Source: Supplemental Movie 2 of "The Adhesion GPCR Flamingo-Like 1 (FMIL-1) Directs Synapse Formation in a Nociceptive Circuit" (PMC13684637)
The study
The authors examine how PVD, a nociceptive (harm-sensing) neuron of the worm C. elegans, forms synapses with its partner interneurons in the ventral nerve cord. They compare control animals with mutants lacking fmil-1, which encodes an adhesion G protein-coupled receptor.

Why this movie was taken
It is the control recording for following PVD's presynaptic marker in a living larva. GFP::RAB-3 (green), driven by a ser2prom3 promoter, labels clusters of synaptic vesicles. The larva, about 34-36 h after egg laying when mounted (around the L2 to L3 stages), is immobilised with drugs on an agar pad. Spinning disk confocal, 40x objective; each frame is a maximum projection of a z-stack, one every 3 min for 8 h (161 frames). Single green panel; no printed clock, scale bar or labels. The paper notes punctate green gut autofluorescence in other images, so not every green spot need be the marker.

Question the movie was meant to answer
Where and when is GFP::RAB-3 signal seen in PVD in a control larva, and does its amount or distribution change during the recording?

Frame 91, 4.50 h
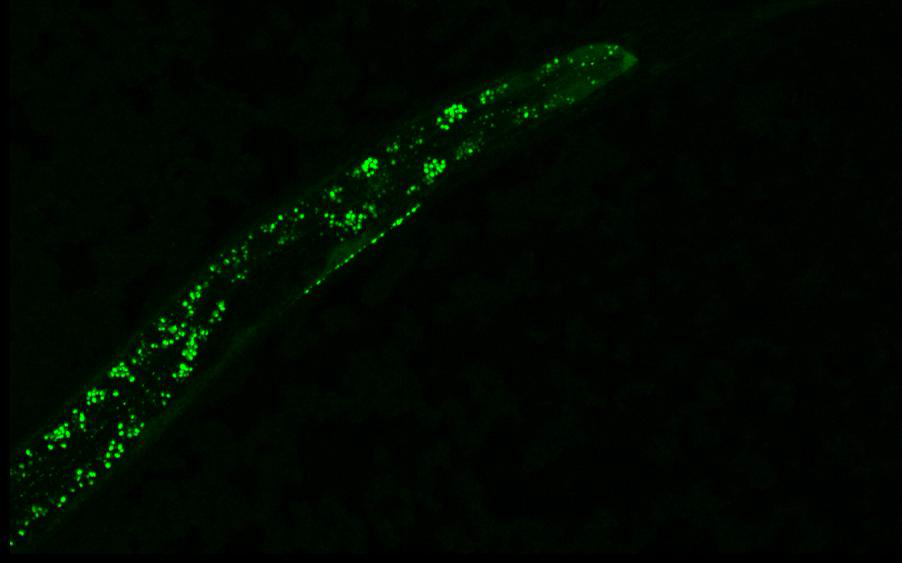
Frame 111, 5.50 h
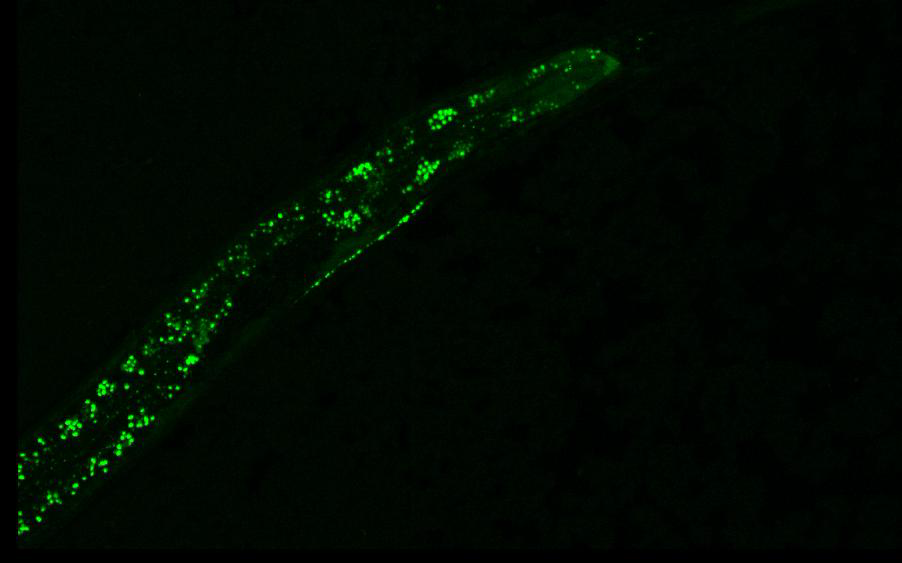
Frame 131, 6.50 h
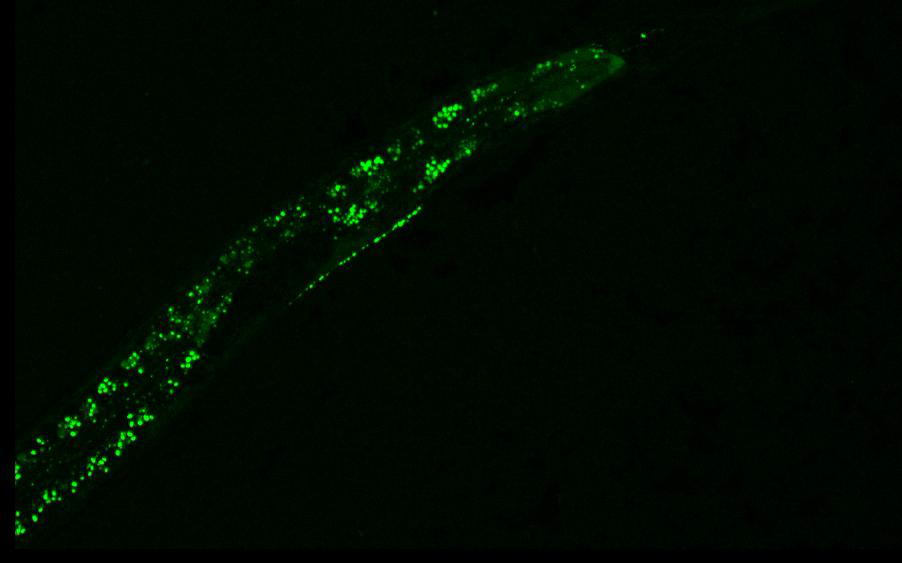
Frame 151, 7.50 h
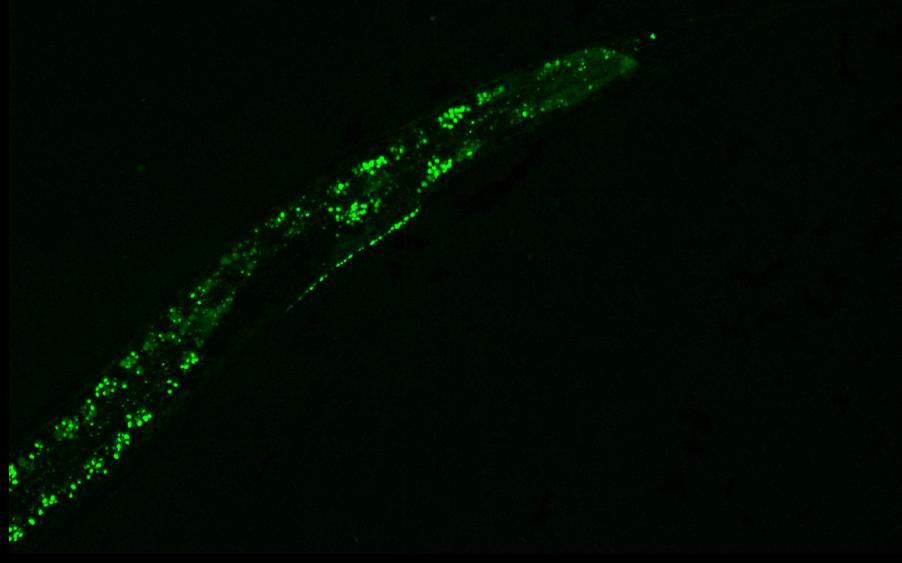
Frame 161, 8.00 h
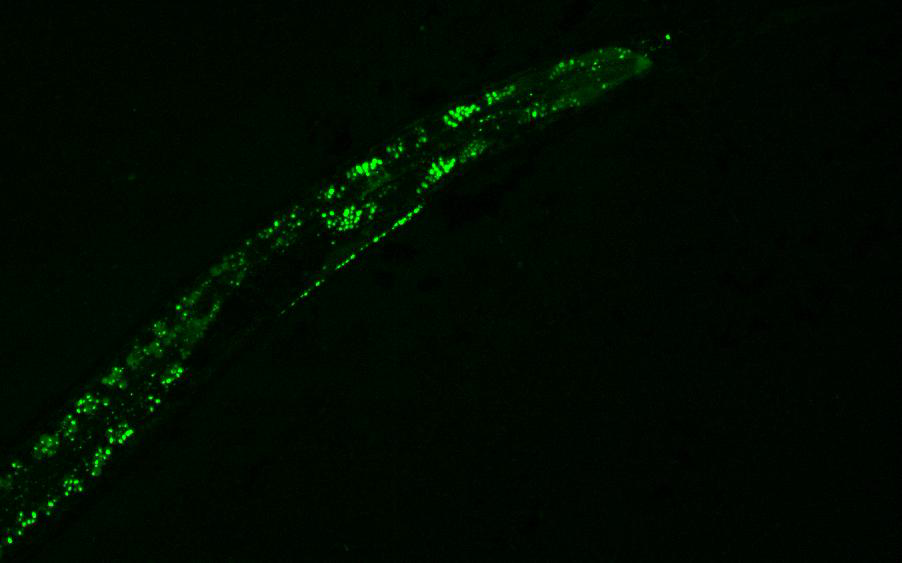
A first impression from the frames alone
Vesicle marker collects near the end of the tailward dendrite, late and progressively. Specks become visible behind the gut at about 4.8 h, after the axonal row is well established, and one becomes distinctly bright by 6.5 h and stays with the tail to 8.00 h. The companion membrane recording, as described in the notes, places it on a dendrite swelling. A dendrite is not expected to be a main site for synaptic vesicles. In other work PVD's tailward dendrite has been reported to have plus-end-out microtubules like the axon, unlike the headward one, so a plus-end kinesin could carry RAB-3 there. My guess is overflow or imperfect sorting once axonal sites fill. Overexpression or stress under drugs could do the same.

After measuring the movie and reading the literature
Vesicle marker builds up in tailward nerve branch
In one control worm larva, a marker of transmitter-filled vesicles, normally gathered in a neuron's output fibre, builds up about tenfold over three hours in a fixed swelling on the neuron's tailward sensing branch, and that branch then grows on past the swelling.

PVD is a worm touch and pain neuron with one output axon and two sensing dendrites, headward and tailward. RAB-3 marks synaptic vesicles and should gather in the axon. In the control movie a green speck appears behind the gut and brightens for three hours. This is one speck in one larva. There was no second larva with a visible tail, no larva without the marker, and no motor mutant, so cause and generality are untested.

The speck is real. GFP there is at background until frame 94 and rises at frames 95-96 (4.70-4.75 h). Summed signal then grows from about 374 at 4.8-5.0 h to 3626 at 7.8-8.0 h. Random background positions never exceeded 11 units, against 35 for the speck at frame 97. The companion movie is the same larva with PVD membrane in mCherry, aligned to 0.3 pixel. It puts the speck on a swelling of the tailward dendrite. The swelling precedes the green signal. Its membrane signal also rises, but only 1.7-fold against 9.7-fold. Bleed-through fails: the same swelling was red with almost no green minutes earlier, and the saturated soma has no matching green.

One correction matters. The speck is at the growing end or fork at about 4.8 h, but does not move with the tip. It stays 29-32 pixels from the gut while the dendrite extends 43-45 pixels beyond it. Fainter specks nearby fade. This is a stationary build-up left behind a growing tip.

The best explanation, at about 0.4, is entry of RAB-3 carriers along plus-end-out microtubules and trapping at that spot. Wild-type tailward PVD dendrites are reported as mostly plus-end-out, and in another neuron reversed dendrite polarity lets RAB-3 in through UNC-104. A bead caused by overexpression or drugs is almost as likely, and a degradative organelle is open. The first reader's overflow idea is weak: axonal signal still rose 16-22% by 8 h, and onset coincides with the dendrite reaching the site.

The source paper counts axonal puncta; I found no mention of dendritic RAB-3, though the Figure 4 image was not available. The nearest paper opened finds RAB-3 not enriched in the headward growth cone; others report dendritic RAB-3 in unc-33 and unc-119 mutants. What is left as new is a timed build-up in the tailward dendrite of one control larva. It is a modest lead, best tested with endogenously tagged RAB-3 in unmounted larvae.

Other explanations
1) Overexpression or drug/mounting stress producing a bead with trapped RAB-3: for, a mCherry swelling that grows 1.7-fold, other small beads, long immobilisation; against, only one bead becomes bright and the dendrite keeps growing past it. About 0.35; can combine with the best explanation. Untested.
2) Endosome, autophagosome or lysosome holding GFP::RAB-3: not excluded; rising bright GFP argues mildly against a strongly acidic compartment (established knowledge). About 0.15. Untested.
3) Autofluorescent granule: about 0.08. Against, it appears as the dendrite arrives, stays on it, and green rises while red is flat at first. The decisive control, a larva without GFP::RAB-3, does not exist here.
4) mCherry bleed-through: excluded.
5) More membrane at a swelling or crossing: explains at most 1.7-fold of 9.7-fold. A second process nears the swelling after about frame 121, after GFP onset.
6) A real presynaptic site: no evidence for or against.
7) Focus or drift: unlikely for the main trend; summed mCherry was 2557 at 4.80 h and 2481 at 5.55 h while GFP went from 370 to 953.

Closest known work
Nearest opened: PMC7375809. Same neuron and marker; the posterior dendrite grows later and is mostly plus-end-out; RAB-3 is robust in the axon and not enriched in the growth cone of the ANTERIOR dendrite. Left as new: a stationary RAB-3 build-up on the POSTERIOR dendrite, timed against its growth, in one larva.
PMC4669152 (opened): wild-type posterior PVD microtubules mostly plus-end-out; kinesin-1 proposed to carry cargo tailward; no RAB-3 passage found.
PMC7904166 (opened): wild-type GFP::RAB-3 clusters described in the PVD axon, mislocalised to dendrites in unc-33.
PMC7159925 (opened): RAB-3::mCherry in PVD cell body and dendrites in unc-119; legends quantify the proximal anterior dendrite.
PMC3591006 (opened): in unc-116 mutants, reversed DA9 dendrite polarity lets UNC-104 bring RAB-3 into the dendrite.
PMC9714909 (opened): posterior dendrite polarity; no RAB-3 passage found.
PMC13108882 and PMC7615967 (opened by keyword): nothing relevant found.
PMC4230729 (abstract only): tubulin mutant with vesicle mistargeting and neurite swelling in touch neurons.
Maniar et al. 2012, cited in PMC7375809 for axonal RAB-3 in PVD, was not found in the search and not read; it could already show this.

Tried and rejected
Checked: bleed-through, channel registration, random-background null, saturation, and frame repetition (no identical neighbouring frames). The first axon measure is clipped by gut spots; the tighter one is still approximate; both rise by 8 h, against a strict overflow account. Tracking before frame 88 drifts into the gut and was discarded. Scoring the mutant tail failed because it is out of field. A headward comparison was not measured because gut granules overlap that dendrite.

